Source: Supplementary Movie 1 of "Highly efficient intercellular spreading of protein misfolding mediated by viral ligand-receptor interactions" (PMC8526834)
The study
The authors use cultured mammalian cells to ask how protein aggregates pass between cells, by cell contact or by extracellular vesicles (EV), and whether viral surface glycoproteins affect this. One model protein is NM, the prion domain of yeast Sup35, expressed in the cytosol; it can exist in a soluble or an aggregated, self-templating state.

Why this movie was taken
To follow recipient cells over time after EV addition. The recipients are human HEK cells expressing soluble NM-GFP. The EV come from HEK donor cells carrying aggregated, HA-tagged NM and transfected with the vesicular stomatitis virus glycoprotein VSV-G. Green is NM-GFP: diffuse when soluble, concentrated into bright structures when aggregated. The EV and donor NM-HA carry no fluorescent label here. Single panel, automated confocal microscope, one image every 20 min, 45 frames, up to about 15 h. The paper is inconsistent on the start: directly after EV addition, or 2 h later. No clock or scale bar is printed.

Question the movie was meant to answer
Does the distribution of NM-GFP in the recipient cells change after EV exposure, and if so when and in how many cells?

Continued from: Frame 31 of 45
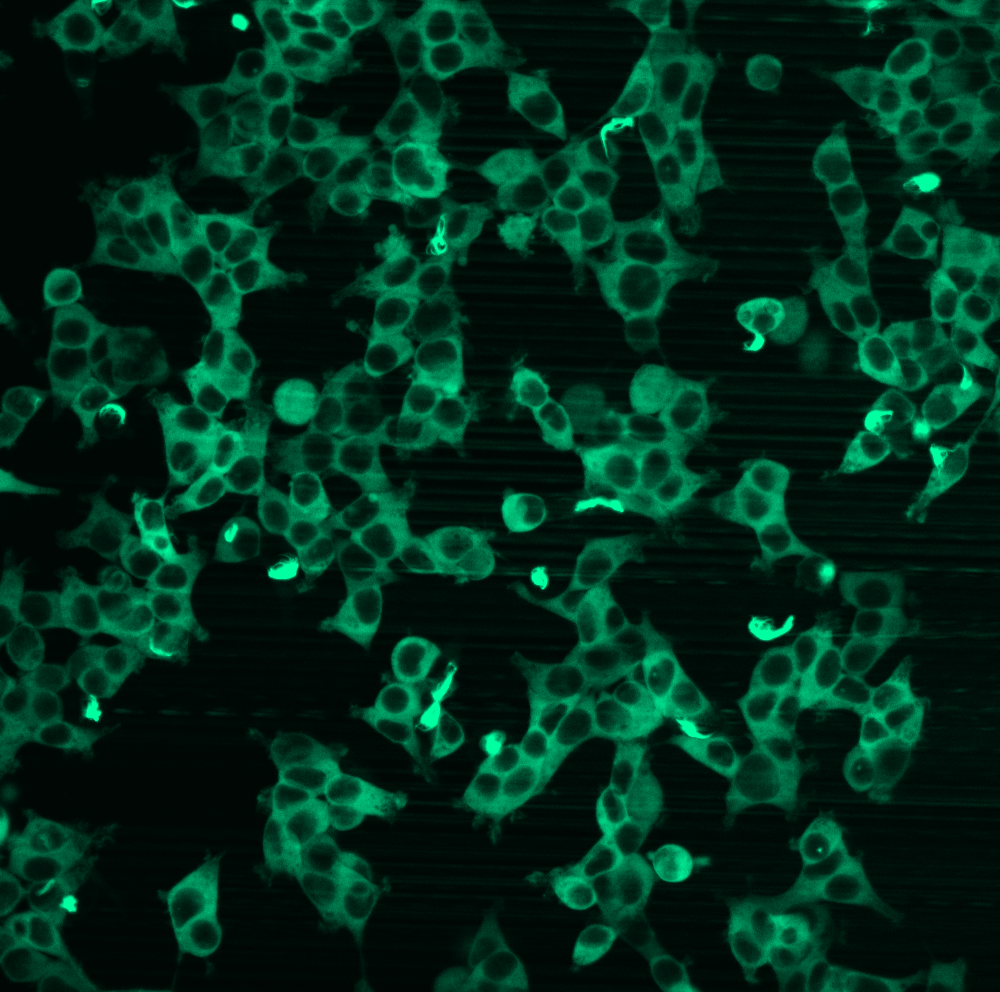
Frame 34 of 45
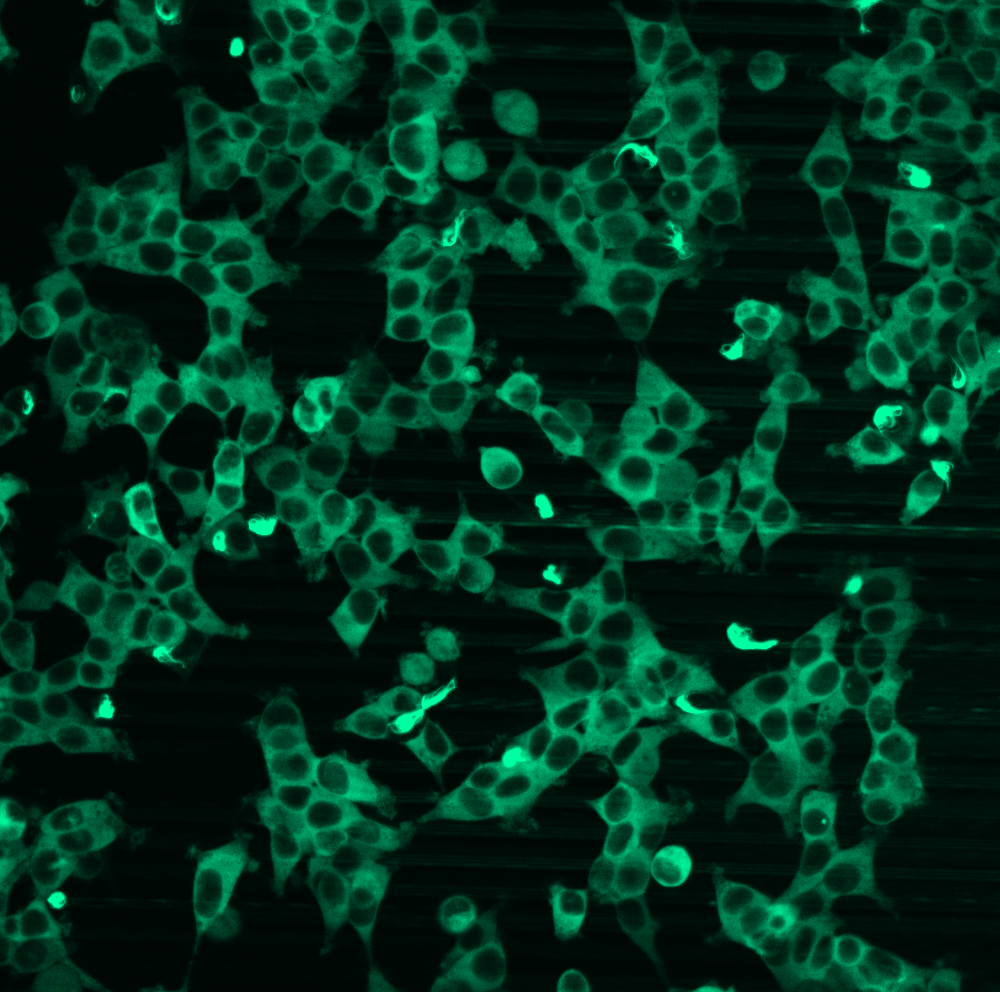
NM-GFP conversion continues at about 11 h into the movie, still in scattered recipients amid a diffuse majority. In the upper central cluster, a faint streak becomes a spiky, bright assembly within about 40 to 60 min, suggesting fibres radiating as they capture soluble protein. A cell at the left margin also gains a curled fibre. The left cluster's thin crescent is now a brighter, frayed tuft, supporting its reading as an early assembly. The nuclear pinpoint still has not grown.

Recipients are also dividing. The large rounded cell that had lost its dark nucleus is now two bright, touching daughters with reformed nuclei, so it was in mitosis. Beside the sister pair's pinched fibre, another cell rounds up and NM-GFP fills its former nuclear space, as expected when the nuclear envelope breaks down; it then splits into two round daughters. All four daughters are diffuse, unlike the pair that converted straight after division, so division does not usually bring conversion. Proximity to a converter also did not visibly seed the second cell, although close contact is not certain.

The central cluster's long ribbon looks like a compact clump within 20 min, so refolding, cell contraction or rotation is likelier than disassembly.

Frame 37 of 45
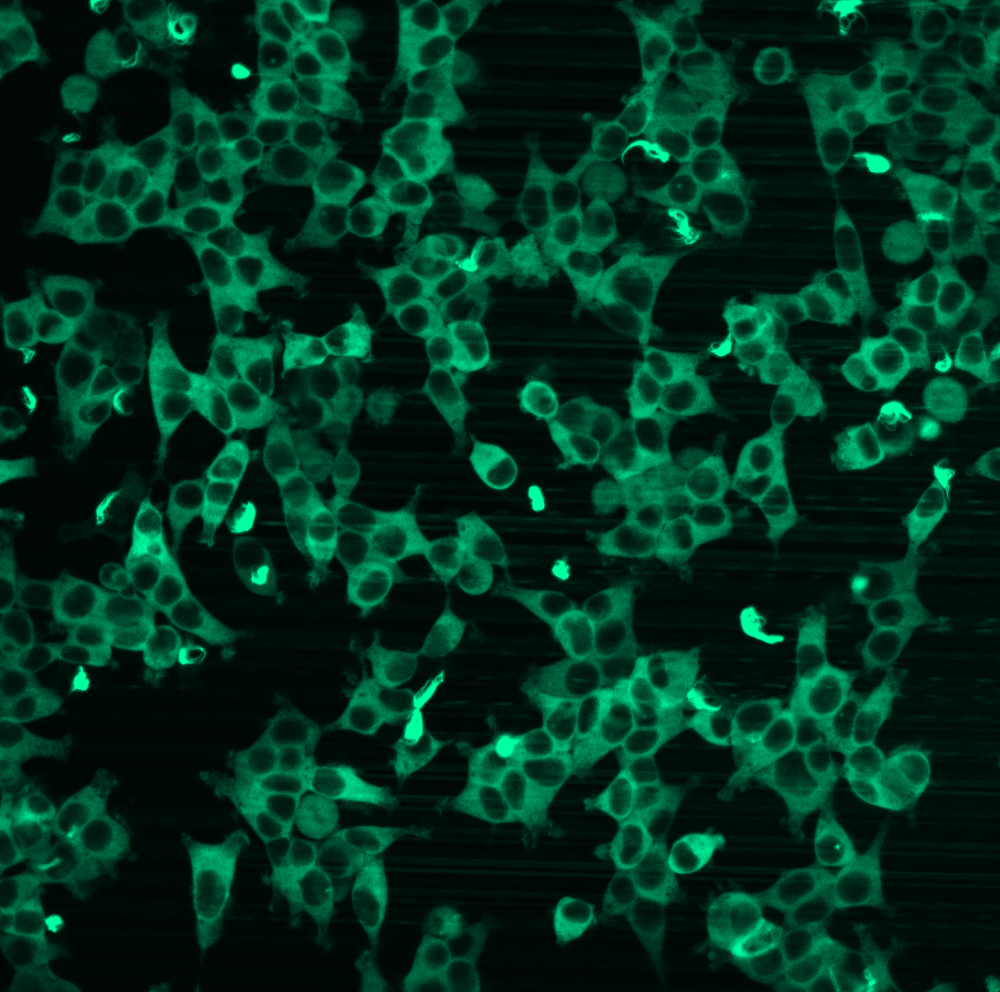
Soluble NM-GFP is still being drawn into new assemblies about 12 h into the movie, again in only a few recipients. At the left, a dim cell that held faint, spiky streaks now carries a bright curled bundle, with little haze left around it, as expected if fibre growth is exhausting its free pool. In the lower right cluster, faint curved streaks appear in hazy cytosol and may be young fibres. A very bright cell beside them, crowded by vacuole-like spaces, shows only a brighter rim where it is squeezed between neighbours, so its uneven glow is not an assembly. A short streak in the upper right cluster may be another early one.

The two recent daughters beside the sister pair's fibre flatten, stay joined by a thin link and remain diffuse, so division has not visibly triggered conversion in them. A very bright cell stretches and migrates without aggregating, which again argues that high NM-GFP alone is not enough. Established clumps travel with their cells; one keeps its clump in a dim cytosol around a clear nucleus. The nuclear pinpoint remains unchanged, so it is still not acting like a productive seed.

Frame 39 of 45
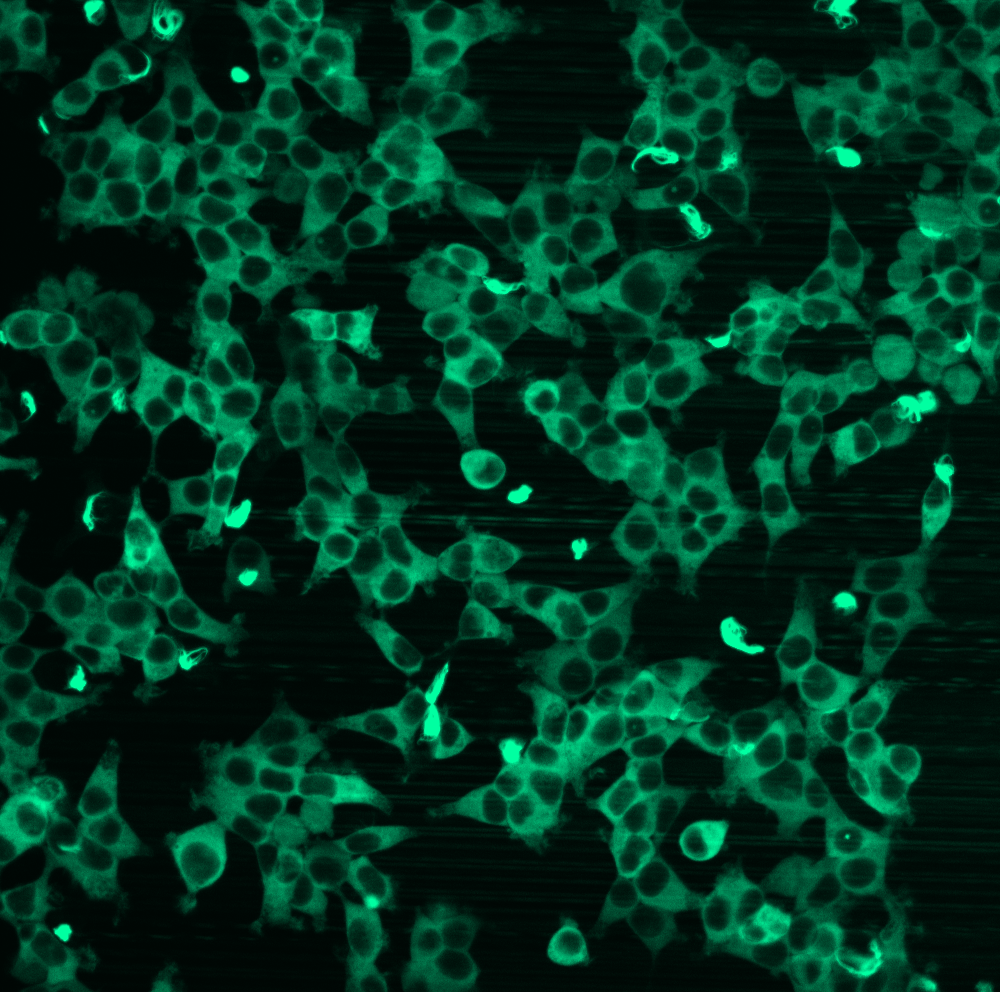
NM-GFP fibres are still growing in recently seeded recipients about 12 h 40 min into the movie, while most cells keep a diffuse pool. In the lower right cluster, the faint streaks seen earlier become a bright curled bundle within about 20 to 40 min, with dimmer cytosol beside it, as expected if their ends are capturing soluble protein. The short streak in the upper right cluster is now a thicker patch at the edge of a hazy cell, which supports calling it an early assembly. In the upper central cluster, a faint speck becomes a brighter, granular patch, perhaps several small fibres not yet bundled.

Established clumps persist, turning and moving with their cells. By contrast, a ribbon in the lower central cluster fades to thin streaks within 20 min; movement out of focus is likelier than dissolution, given earlier disappearances and returns. A spindle-shaped cell rounds up without aggregating, and the nuclear pinpoint remains small in its diffuse cell.

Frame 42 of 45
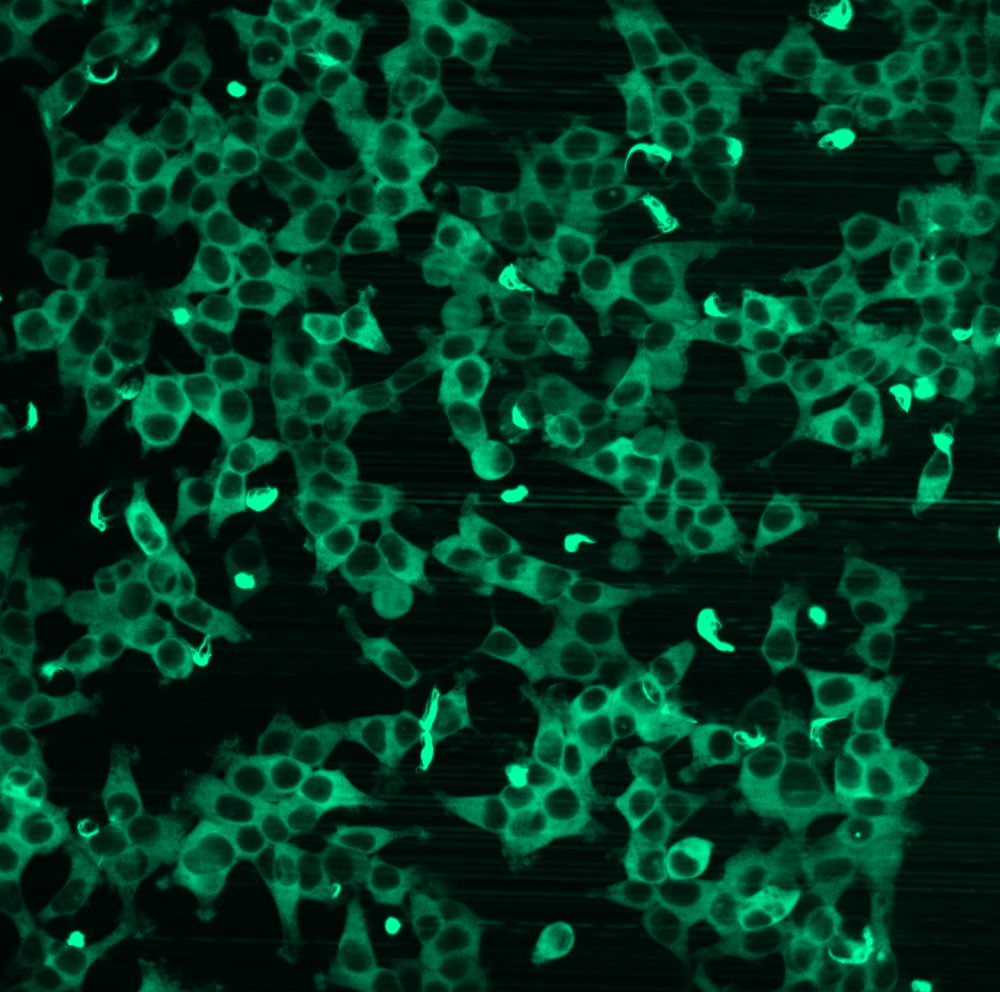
NM-GFP is still converting in new recipients about 13 h 40 min into the movie, though most cells remain diffuse. In the central cluster, one of the touching pair that blebbed strongly for hours shows a bright rim around its nucleus, then gathers that signal into a cap and a dense clump over about 40 to 60 min while its remaining haze dims, again suggesting fibre growth at the expense of the soluble pool. It stayed diffuse for about 12 h in the same medium as the early converters, so waiting times differ greatly between cells; its partner is still without a clear fibre. In the lower right cluster, a hazy cell gains a curved fibre. The granular patch in the upper central cluster is now a dense cap, supporting small assemblies that grow and merge.

Below the central cluster, a rounded cell with NM-GFP filling its former nuclear space divides into two diffuse daughters, another sign that recipients keep cycling during exposure. An isolated compact clump nearby opens into a comma shape within 20 min and holds it, more like rotation or cell reshaping than disassembly. The nuclear pinpoint remains unchanged.

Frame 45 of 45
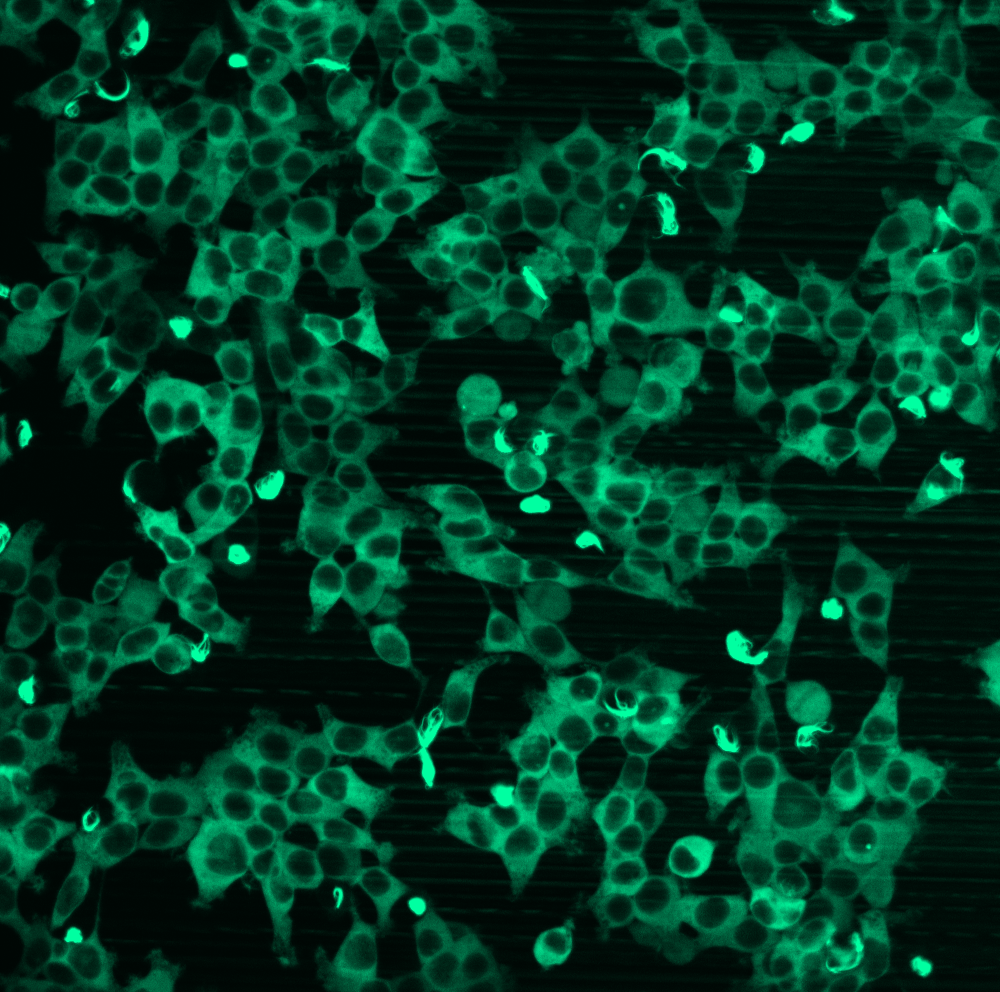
NM-GFP is still being templated into fibres at the end, about 14 h 40 min into the movie. The partner of the central cluster's recent converter gathers its patchy haze into a clump within about 40 min, and the clump then frays into spiky bundles. The two touched for most of the movie and converted about an hour apart, so contact transfer is plausible, but separate EV seeding would look the same. In the upper left, a faint streak thickens into a bright bundle, and fine streaks in the lower central cluster become curled fibres amid remaining haze.

Recipients also keep rounding up: several cells lose their dark nuclei, probably entering mitosis, and stay largely diffuse, one right beside a fibre tuft. The lower right nuclear pinpoint became brighter over the first hours, then stayed a small dot to the end, and its cell never lost its haze.

Roughly forty-five cells now hold assemblies, from almost none at the start, or about one in eight of those in view; most remain diffuse. Staggered onset from about 1 h 20 min, followed by growth over tens of minutes to hours, fits rare seed entry as the limiting step. Spontaneous aggregates of full-length NM occurred in fewer than 0.3% of cells in a mouse line (PMC6048315), so so many are unlikely to be chance, but attributing entry to VSV-G needs controls without it.

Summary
Each HEK recipient makes a pool of soluble NM-GFP that an aggregated NM seed can convert, provided the seed reaches the cytosol. VSV-G probably helps by fusing EV with endosomal membranes, though neither EV nor seeds are visible here. At the start, NM-GFP fills the cytosol smoothly around dark nuclei in nearly every cell. The first converter shows a cytosolic focus at about 1 h 20 min and a clear crescent by about 2 h; five more begin between roughly 2 h 20 min and 3 h. Roughly six cells hold large assemblies at 4 h 20 min, twelve at 6 h 20 min, twenty-five at 9 h and forty-five at 14 h 40 min. Individual cells usually go from faint streaks to ribbons, tufts or clumps within 20 to 60 min, some over two hours or more, while their haze often fades. This fits a rare, variable seeding step followed by templated growth that consumes soluble protein. Meanwhile the diffuse majority spreads, migrates and divides, and the cell number in view roughly doubles.

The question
Yes: NM-GFP goes from diffuse to concentrated in a minority of recipients, from about 1 h 20 min into the movie, asynchronously and still continuing at the end. Frame 1 shows the baseline, frames 5 to 8 the first conversion, frame 14 the early group, and frames 28, 37 and 45 the accumulation. About forty-five cells hold assemblies at the end among some 370 with a visible nucleus, about 12%, against 2 to 3% at 4 h 20 min; the numbers are approximate because cells divide, move and leave focus. The movie answers clearly that the distribution changes, and partly when and in how many cells, since the delay after EV addition could be 2 h longer. It cannot show that EV or VSV-G caused the change without untreated and VSV-G-free controls. Spontaneous NM aggregates were below 0.3% in a mouse neuroblastoma line (PMC6048315), which makes chance an unlikely cause here, but that is another cell line.

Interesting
After the first group, converters accumulate at a fairly steady rate of about four per hour, with no clear plateau in number. Because the population also grows, the converted fraction rises more slowly late on. Seeds may escape endosomes slowly, EV may keep arriving, or converted cells may seed neighbours: two touching cells stayed diffuse for about 12 h, then converted about an hour apart. I am fairly sure of the trend, not the cause. Washing out EV, blocking endosomal acidification at different times, and sparse plating would separate these.

One cell converts straight after dividing. Foci form in the two daughters, first in one on the side facing its sister and then in the other 20 min later, join into a single fibre, and the fibre stays pinched at a waist to the end. The fibre probably grew through the bridge between the sisters and was squeezed as it closed. I am confident of the sequence and fairly sure of the bridge. In other work NM-GFP aggregates passed to both daughters (PMC6048315). Other daughters here stay diffuse. Membrane and tubulin markers would show the bridge and whether the fibre delays final separation.

Small dots lie inside the dark outlines of some nuclei from the first frames. One in the lower right brightens over the first hours, then holds steady to the end while its cell remains diffuse, and in at least two converters the cytosolic assembly starts apart from such a dot. They are probably nuclear NM-GFP separated from the cytosolic pool. Persistence is clear, nuclear location very likely. Z-stacks with a nuclear-envelope marker, and photobleaching, would test this.

Assemblies differ in form: long ribbons, frayed tufts and compact clumps, with near-complete or partial loss of haze. Seed number, NM-GFP level or distinct aggregate conformations might explain this, but viewing angle also contributes. I am moderately sure the differences are real. 3D imaging and following the progeny of converted cells would test whether the forms are inherited.

